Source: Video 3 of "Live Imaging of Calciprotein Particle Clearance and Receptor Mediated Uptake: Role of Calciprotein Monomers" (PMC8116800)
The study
Fetuin-A is a negatively charged plasma protein that binds calcium phosphate, forming small calciprotein monomers (CPM) and larger calciprotein particles. The authors inject fluorescent versions into mice and ask which organs and cells handle each form.

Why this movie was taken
CPM preparations contain up to about 90% mineral-free fetuin-A, so free fetuin-A monomer was filmed alone as the comparison. The kidney of a living, anaesthetised mouse is imaged by intravital two-photon microscopy (40x water objective). Red: membrane-anchored tdTomato, expressed in all cells. Blue: Hoechst 33258, nuclei. Green: Alexa488-labelled bovine fetuin-A, injected into the tail vein a few seconds after recording starts (900 µg according to the results text). The paper reports punctate yellow autofluorescence in distal tubules before injection, which is not the label. It follows glomerular capillaries, the Bowman space around them, peritubular capillaries, and proximal and distal tubules. Single panel; printed clock 0 to 40 min; scale bar 50 µm.

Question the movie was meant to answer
Where in the kidney does injected free fetuin-A appear, when, and how does its signal change over time?

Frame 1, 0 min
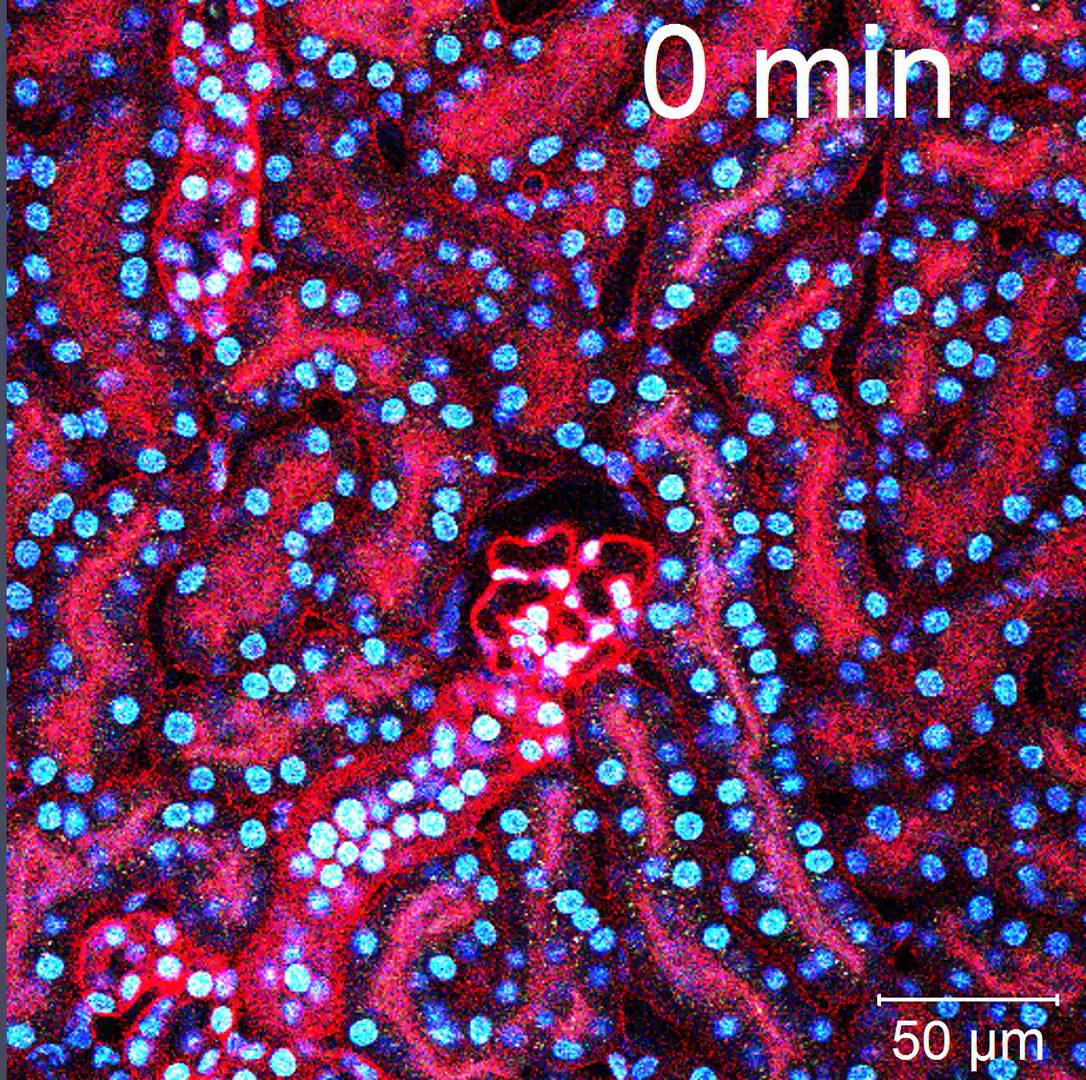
This is living kidney cortex, where blood is filtered and the filtrate is then reclaimed. The glomerulus near the centre is a tuft of capillaries, its membrane-tdTomato walls looping around dark lumens. Plasma water and small solutes normally cross this wall into the surrounding Bowman space, the dark crescent capping the tuft, and flow on into the proximal tubule. Proximal cells carry a dense brush border, which probably accounts for the broad tdTomato bands along the middle of many tubules, and they recover filtered proteins by endocytosis, in other work largely through megalin and cubilin. Segments with strongly labelled membranes and crowded nuclei, such as the one running up to the glomerulus, are probably distal. Dark slits between tubules are peritubular capillaries.

The experiment asks how this barrier and these cells treat mineral-free fetuin-A. At roughly 50 to 60 kDa and negatively charged, it lies near the size range where filtration becomes restricted, so it could stay in plasma, leak through, or be taken up.

At this moment the kidney is at baseline: capillary lumens and Bowman space show no evident fetuin-A. The fine yellowish specks in some tubule walls precede any label, so they are autofluorescence, probably lysosomal, and must be discounted later.

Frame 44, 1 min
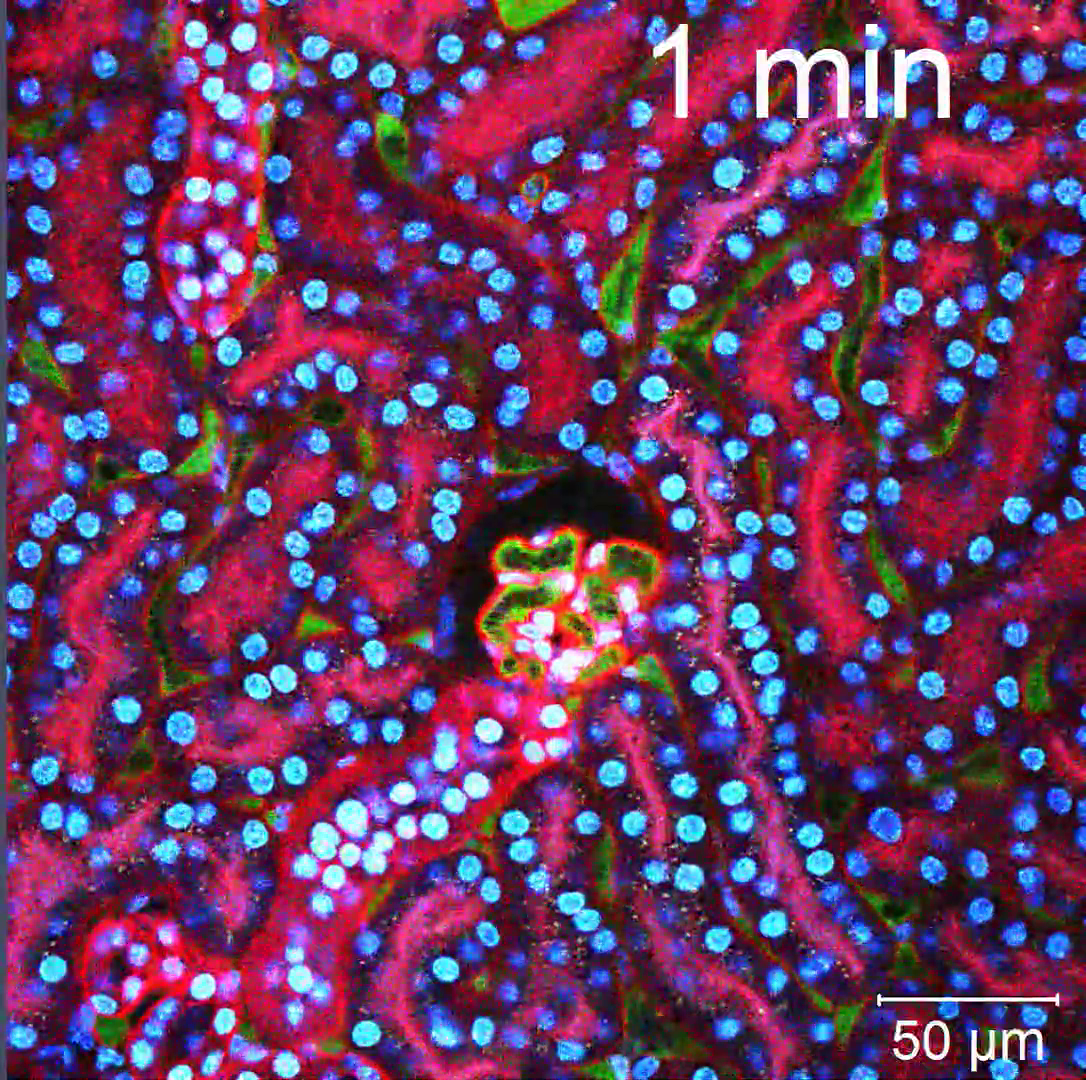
Fetuin-A has reached the kidney in the blood, glomerulus first. About 12 s into the recording label enters the glomerular capillary loops, and most peritubular capillaries follow one to a few seconds later, which fits cortical blood crossing the glomerulus before it supplies the tubules. The slits between tubules are therefore confirmed as perfused capillaries. Both beds look brightest soon after arrival and somewhat dimmer by 1 min, probably because the concentrated bolus is mixing into the whole plasma volume. Dark patches and streaks inside the labelled lumens are probably red cells, which exclude the protein as they flow past.

Bowman space stays dark against the bright tuft, so the filtration barrier is holding back most of the fetuin-A. Over the tens of seconds after the loops fill, it does gain a very faint, even haze, roughly a tenth of the loop signal as displayed; dilute filtrate would do this, but so would scattered light, since other dark tissue also brightens slightly. Tubule cells show no evident uptake yet; their fine specks were present before injection.

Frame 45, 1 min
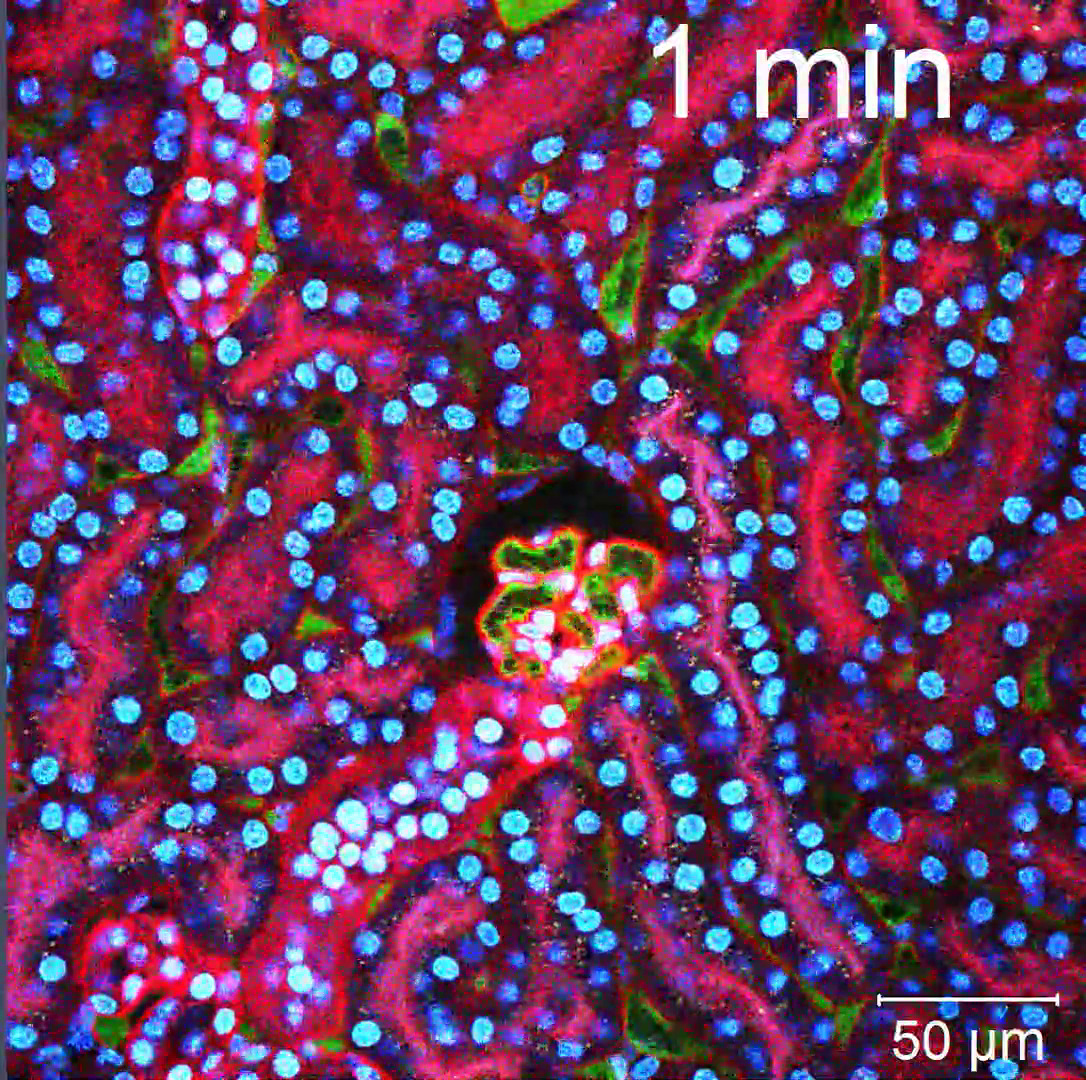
Fetuin-A stays in the plasma, and the kidney's handling of it does not visibly change over this interval, which is shorter than one clock minute. Glomerular loops and peritubular capillaries remain labelled at about the same level. Since a mouse's blood circulates in seconds, the bolus is probably now largely mixed, and any later fall should reflect slower loss from plasma. Small shifts in the dark streaks inside the lumens fit red cells passing through.

Bowman space remains dark and the tubule cells gain no new label, so neither filtration nor uptake can be established yet.

One identification needs caution: the autofluorescent specks flank the central tdTomato bands I read as brush border, whereas the paper places such specks in distal tubules. Other intravital kidney work identifies proximal tubules by just this pair, autofluorescence and brush border, finds distal tubules without it, and separates early from later proximal segments in mice by autofluorescence (PMC8988037). The speckled segments are therefore more likely later proximal, though nothing here marks segments. New, growing signal along the luminal side of cells would be better evidence of protein uptake.

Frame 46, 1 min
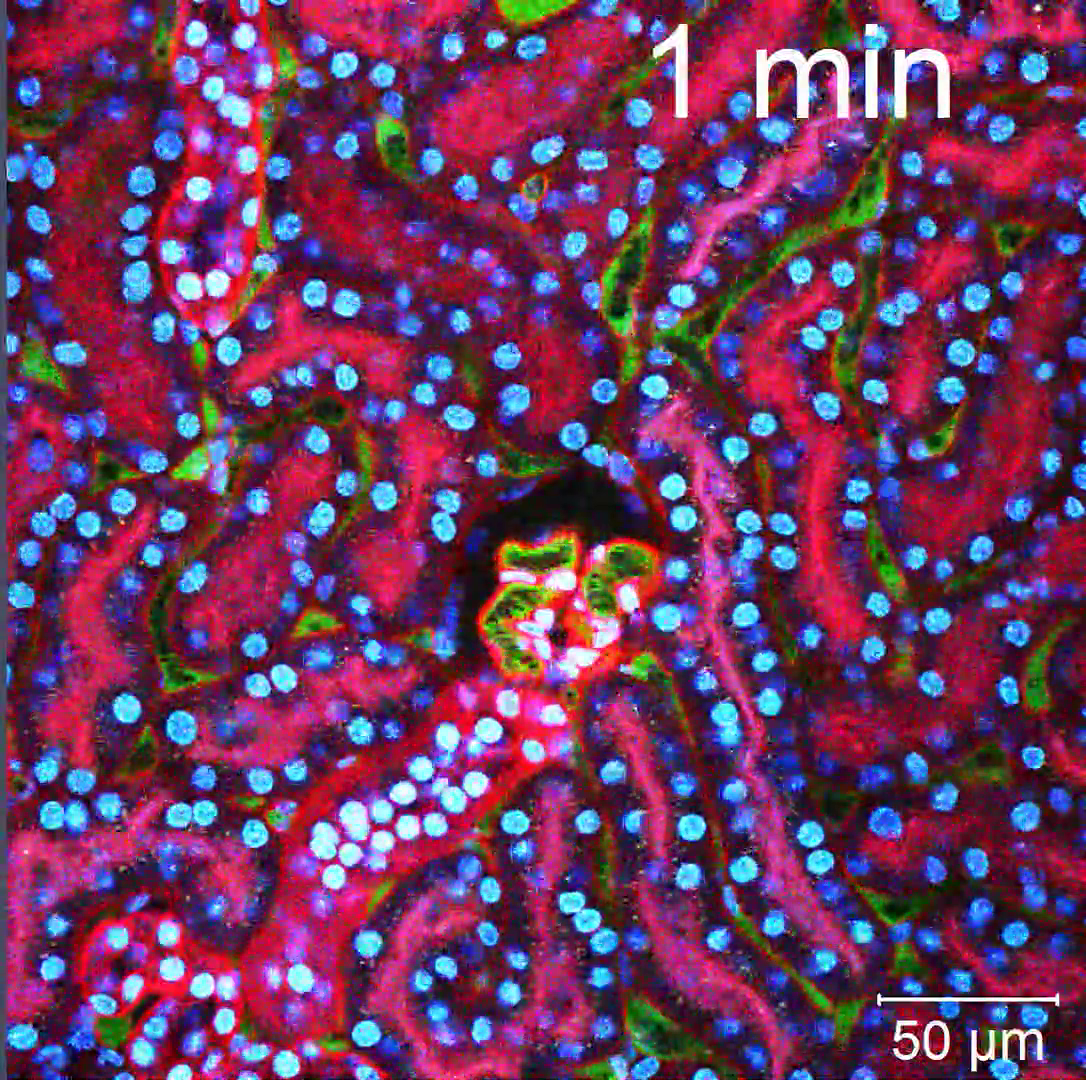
Fetuin-A is still circulating as a plasma protein, with no detectable loss into filtrate or tubule cells over this sub-minute interval. Glomerular loops and peritubular capillaries keep their label, while Bowman space remains dark right up to the capillary wall. A few peritubular capillaries look fuller or longer, but the nuclei around them have changed too, so the optical plane has probably shifted slightly and this need not mean new delivery.

Within many vessels, fetuin-A is brightest beside the tdTomato-lined wall and darker, with streaks, toward the middle. This fits flowing blood: red cells tend to travel centrally and leave a plasma-rich layer at the wall. Some binding to the endothelial surface could add to the rim, and these frames cannot separate the two. A rim that outlasted the plasma signal would favour binding.

Tubule specks are no more abundant than before, so they still give no evidence of uptake.

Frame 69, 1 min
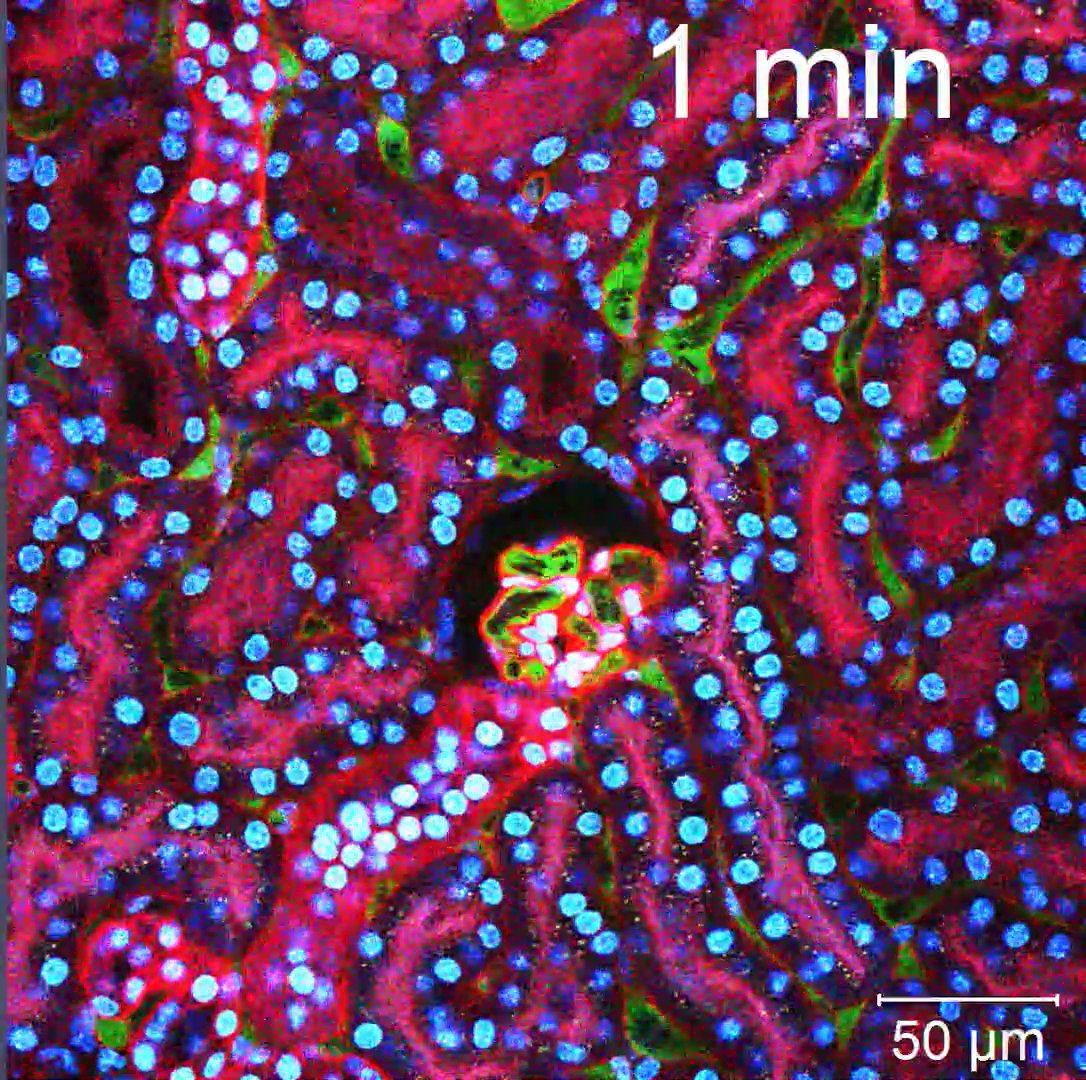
Filtrate is starting to flow through the tubules, and it briefly carries label. Dark lumens open one after another inside tubules that had looked solid: first the long tubule at the upper left, beside the blind-looking tubule end with crowded nuclei, then the lumen just above the glomerulus, then the winding segment beside it. The optical plane shifts at the start of this interval, but the openings continue after nuclei have settled, so most of them reflect lumens being distended by fluid.

The lumen above the glomerulus fills with faint label about 40 s after fetuin-A entered the capillaries, then loses it within about 10 s. The winding segment shows the same weak signal roughly 14 s later and 70 µm away. This order suggests that fluid moves from the first into the second, if they are connected. Something labelled has therefore crossed the glomerular barrier, but a short pulse could be intact fetuin-A or, just as well, labelled fragments or free dye. The upper-left lumen opens with no clear label.

Most fetuin-A remains in the blood: glomerular loops keep their label beside a dark Bowman space, and peritubular capillaries stay filled. Tubule cells gain no label, and the specks beside the central tdTomato bands are no more abundant.

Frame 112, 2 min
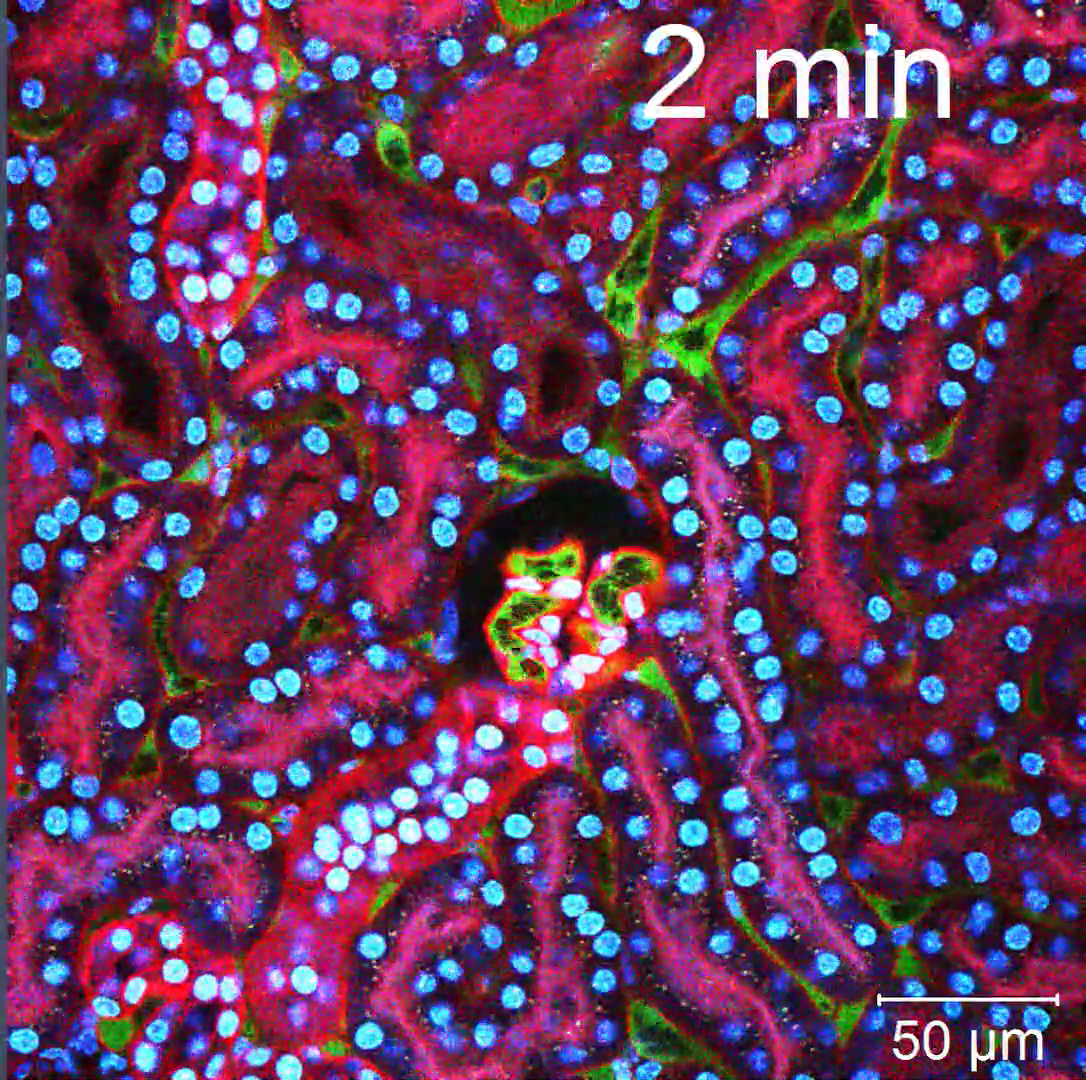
A pulse of labelled filtrate is travelling through several tubules and opening their lumens as it goes. In the tubule at the right edge, the dense tdTomato core is replaced by faint label along its length in sequence, covering about 60 µm in some 9 s. Two lumens left of the glomerulus follow a few seconds apart. In each, label arrives just as the brush borders part, then fades over seconds to tens of seconds while the lumen stays open and dark. Neighbouring nuclei largely hold their positions, so a front of fluid distending the lumens explains this better than a plane shift. The injected volume could have raised filtration or tubular pressure, but neither is measured here.

Filtration of label is therefore seen, though not its identity. Plasma stays well labelled after the pulse has gone, so a steady leak of intact fetuin-A would not by itself give so short a signal. A small dye or fragment fraction that leaves plasma quickly, or a front concentrated by water reabsorption, is a likely source; upstream recapture of protein may also clear the later filtrate.

Most fetuin-A still fills glomerular loops and peritubular capillaries, and Bowman space stays dark. The narrow, speckled segments remain largely closed, and no tubule cells visibly accumulate new label.

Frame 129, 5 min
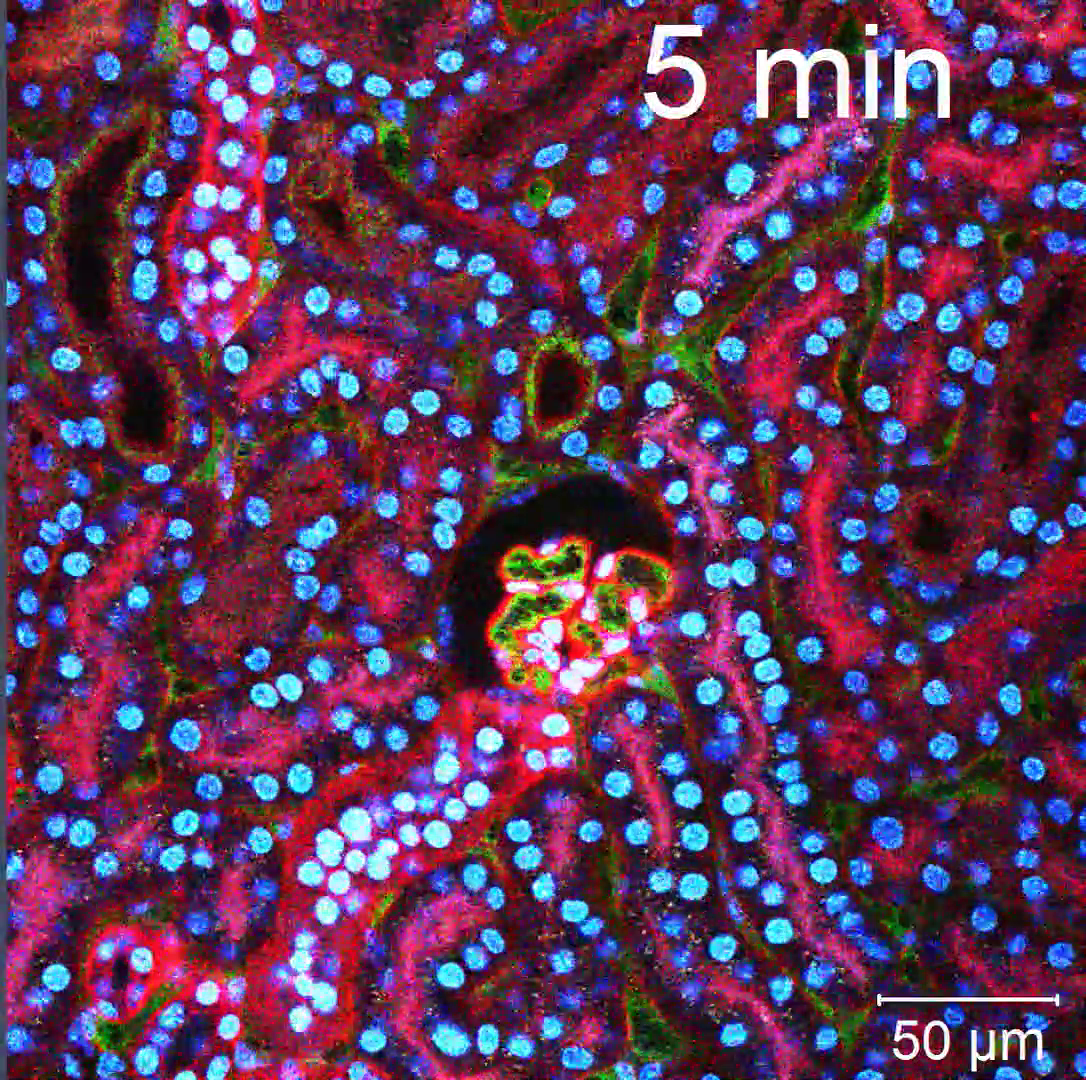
Some proximal tubule cells have begun capturing fetuin-A from the filtrate. A rim of label appears around the open lumen just above the glomerulus at about 3 min, then strengthens and turns grainy by 5 min, and a similar rim outlines the long open tubule at the upper left. The label lies between lumen and nuclei, on the apical side, as expected if protein binds the brush border and enters subapical endosomes, probably through megalin and cubilin. Delivery from the capillaries would instead label the basal side first.

These lumens and Bowman space look dark, yet their cells gain label, so they can concentrate filtrate too dilute to see. Labelled fragments could contribute. The filtrate pulse meanwhile reaches further tubules: it passes through a wide one at the top of the field at about 2 to 2.5 min, parting its brush border, and is in another near the upper-left corner by 4 min. Yet a lasting apical rim forms only in some tubules, perhaps early proximal segments, which in other work have the greatest endocytic capacity (PMC8988037). Speckled closed segments gain no clear rim. Capillary label looks dimmer at 5 min, but the optical plane is briefly displaced just then.

